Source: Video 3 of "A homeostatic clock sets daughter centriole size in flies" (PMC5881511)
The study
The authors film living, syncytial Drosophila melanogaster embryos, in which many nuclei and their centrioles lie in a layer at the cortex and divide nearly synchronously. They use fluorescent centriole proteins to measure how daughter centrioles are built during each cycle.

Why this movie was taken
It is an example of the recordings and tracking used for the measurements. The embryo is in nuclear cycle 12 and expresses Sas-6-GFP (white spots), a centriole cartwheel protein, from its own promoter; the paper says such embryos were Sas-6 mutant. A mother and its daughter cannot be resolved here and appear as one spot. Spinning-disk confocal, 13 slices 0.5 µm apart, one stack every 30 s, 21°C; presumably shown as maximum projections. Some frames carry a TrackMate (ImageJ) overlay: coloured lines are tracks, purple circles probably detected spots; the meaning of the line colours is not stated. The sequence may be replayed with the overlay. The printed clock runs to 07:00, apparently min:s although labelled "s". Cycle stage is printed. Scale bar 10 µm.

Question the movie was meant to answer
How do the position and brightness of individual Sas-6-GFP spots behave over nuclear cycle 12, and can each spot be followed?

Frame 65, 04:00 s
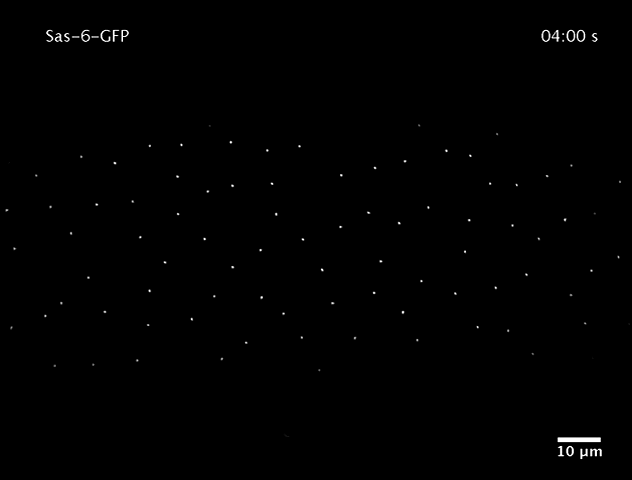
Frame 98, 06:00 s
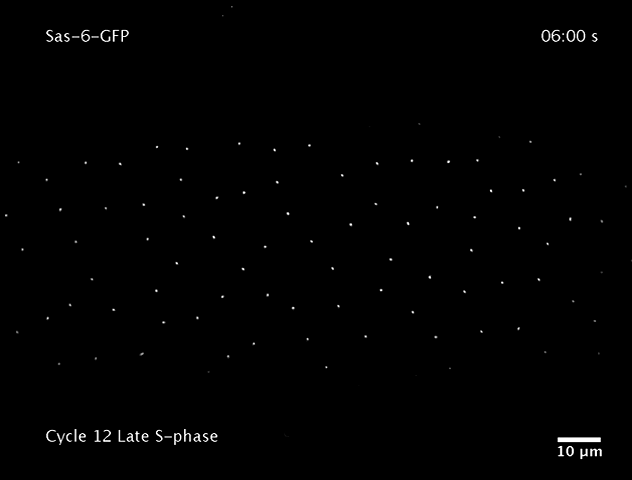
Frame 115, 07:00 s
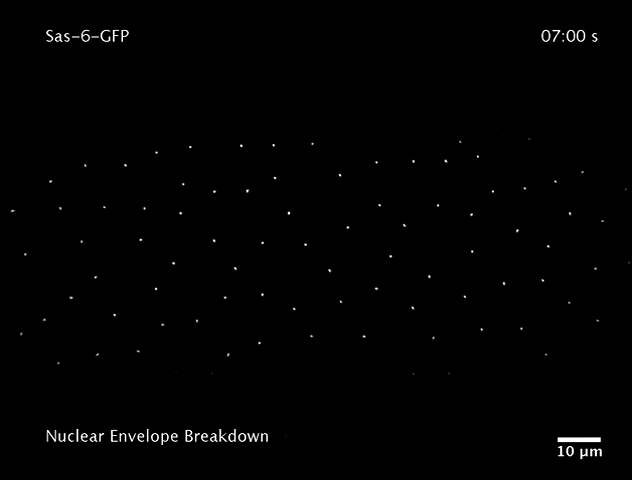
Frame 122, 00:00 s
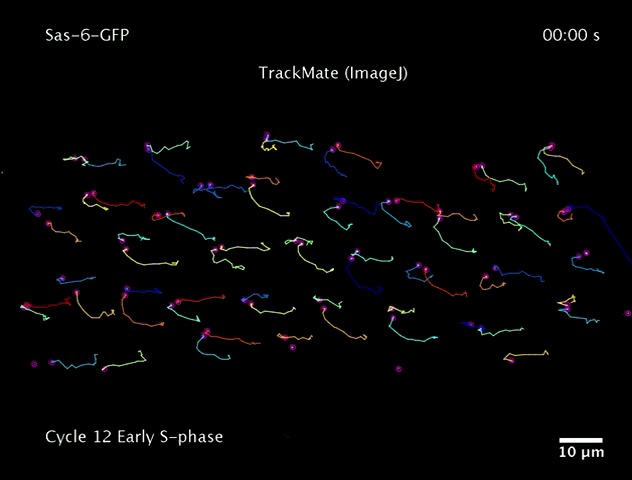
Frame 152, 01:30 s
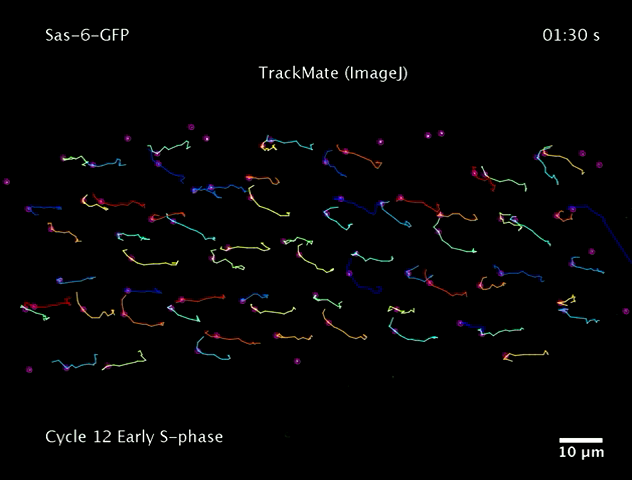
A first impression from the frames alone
After a pause, nearly every centrosome pair takes one more shared step apart, starting before the printed envelope breakdown. Frames and notes: median partner spacing stays near 7.7 µm from about 04:30 to 06:00. In the last minute 29 of 30 followed pairs widen, to a median of about 8.7 µm, and the array as a whole does not stretch. Widening is already visible at 06:30, when the printed stage is still late S-phase. Established: dynein on actin caps, kinesin-14 and nuclear elasticity are proposed to balance in these embryos [PMC3069073]. Inference: separation has two stages, and a common mitotic-entry signal such as rising Cdk1 activity shifts a local force balance before the envelope is lost.

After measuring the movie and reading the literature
Centrosome pairs step apart as mitosis begins
In one fly embryo, paired centrosomes pause about 7.6 µm apart and then 30 of 31 followed pairs move about 0.8 µm further apart in the film's last minute, most likely the ordinary lengthening from prophase into the early spindle; whether it truly begins before the nuclear envelope opens is untested.

First, what could not be tested: this file has no depth information, no visible envelope signal (zero between partners) and no perturbation. Cause, and exact order relative to envelope breakdown, therefore stay open.

What is seen is solid. In this one embryo I followed 31 centrosome pairs through 15 real time points. Partners separate quickly, slow, and sit near 7.5-7.6 µm from 04:30 to 06:00, drifting by only 0.18 µm. From 06:00 to 07:00, 30 of 31 widen, by a median of 0.84 µm. At 06:30, 26 of 31 already have, by 0.36 µm, although only 16 of 31 exceed their own plateau maximum. Late stragglers do not explain it: all 24 pairs already beyond 7 µm also widen. The layer does not stretch. The gain is uneven across x and with axis angle, and the film ends before the movement does.

Video 7, with labelled microtubules, repeats the pattern in 10 of 11 pairs. Its pause is less clean: pairs creep by 0.4 µm between 04:00 and 05:00 in 9 of 11. The main rise, 05:30-06:00, coincides with microtubules filling the space between partners in all 11 and with spindle formation. In the preceding 30 s the gain is 0.05 µm, and pairs with more microtubule signal between them tend to gain more (rho 0.72). That correlation vanishes in the next interval (rho -0.01), aster centres are inexact, and aster glow may contribute, so it is suggestive only.

The simplest reading, about 75%, is ordinary lengthening from prophase spacing to early spindle around envelope breakdown. Cycle 12 spindles reach 10 µm, so the pairs must lengthen after this plateau. The nearest paper opened, PMC3069073, describes a transient steady state followed by further separation, and a balance of dynein against kinesin-14 and nuclear elasticity; it places that steady state after breakdown. I could not see its graphs, and older primary papers were unavailable.

A start before breakdown is possible. The authors inferred breakdown from sum projections, so the printed 07:00 has a basis, and widening at 06:30 precedes it. But the label is for the whole field at 30 s sampling, and Video 7 does not support an early start. Cdk1 as trigger is untested. Tilt into the image plane, needing about 25 degrees in a typical pair, is unlikely but not excluded.

The source figures of this experiment (2, 3, 4, 9, S3) plot intensity and timing, not spacing. What is left as new is small: the timing and pair counts in this strain.

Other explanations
Not mutually exclusive. 1) A force change at mitotic entry that starts before NEB (first reader's view), about 35% as a contributor. For: 26/31 pairs at 06:30 before the printed NEB; centrosomal microtubules rise rapidly before NEB in PMC10898259. Against: only 16/31 exceed their own plateau maximum at 06:30; Video 7 gives 7/11 and +0.05 µm just before the microtubule jump. The Cdk1 part is wholly untested. 2) Tilt into the image plane without true lengthening, about 10%: needs a typical 25 degree tilt (3.7 µm in height) at 06:00 removed nearly at once; fits the 6 µm stack, no z data; partner-brightness proxy negative but weak (rho -0.10). Partial tilt could add to the gain. 3) Late stragglers catching up: not enough, 24/24 pairs already >7 µm also widen. 4) Array stretch or drift: <1%. 5) Tracking or pairing error: <2%; 30/31 here, 29/30 by the first reader. 6) Compression or repeated frames: <1%; one unique image set per clock step used.

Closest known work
Nearest: PMC3069073 (opened): 'After NEB, a transient steady state is reached in prophase, after which the centrosomes separate and the spindle elongates further'; plots pole-pole distance against NEB (Figs 2B, 5A, graphs not visible to me); force balance of cortical dynein against kinesin-14 and nuclear elasticity. Same: two-stage separation, steady state then lengthening. Differs: text puts the steady state after NEB; here it precedes the printed NEB. PMC3080273 (opened): cycle 12 spindle 10 µm before anaphase B. PMC9210305 (opened): cycle 13 separation time and 4.4 µm endpoint in late prophase, no step curve in passages read. PMC10898259 (opened): microtubule rise before NEB, no spacing. PMC9671068 (opened): ER envelope indentation at poles at NEBD. Left as new: only the 30 s timing and pair-by-pair counts in this strain. Sharp 2000, Cytrynbaum 2005, Wollman 2008 and Cao 2010 are cited there but could not be opened (three guessed ids failed).

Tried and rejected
Array stretch (affine fit): none. Edge effect in y: none (rho 0.15, p = 0.42). Brightness asymmetry as tilt proxy: none, weak test (all). Nucleoplasmic signal as an NEB readout in Video 3: displayed value is 0 from 03:00, unusable. First Video 7 tracking kept 3 pairs and showed a fall at 05:30 from broad blobs; replaced by a sharper filter, 11 pairs. Equalising of spacing (CV 9.9% to 7.6%): not pressed, since the link to earlier spacing weakens at 05:00. Open copies of the primary force-balance papers: not found.

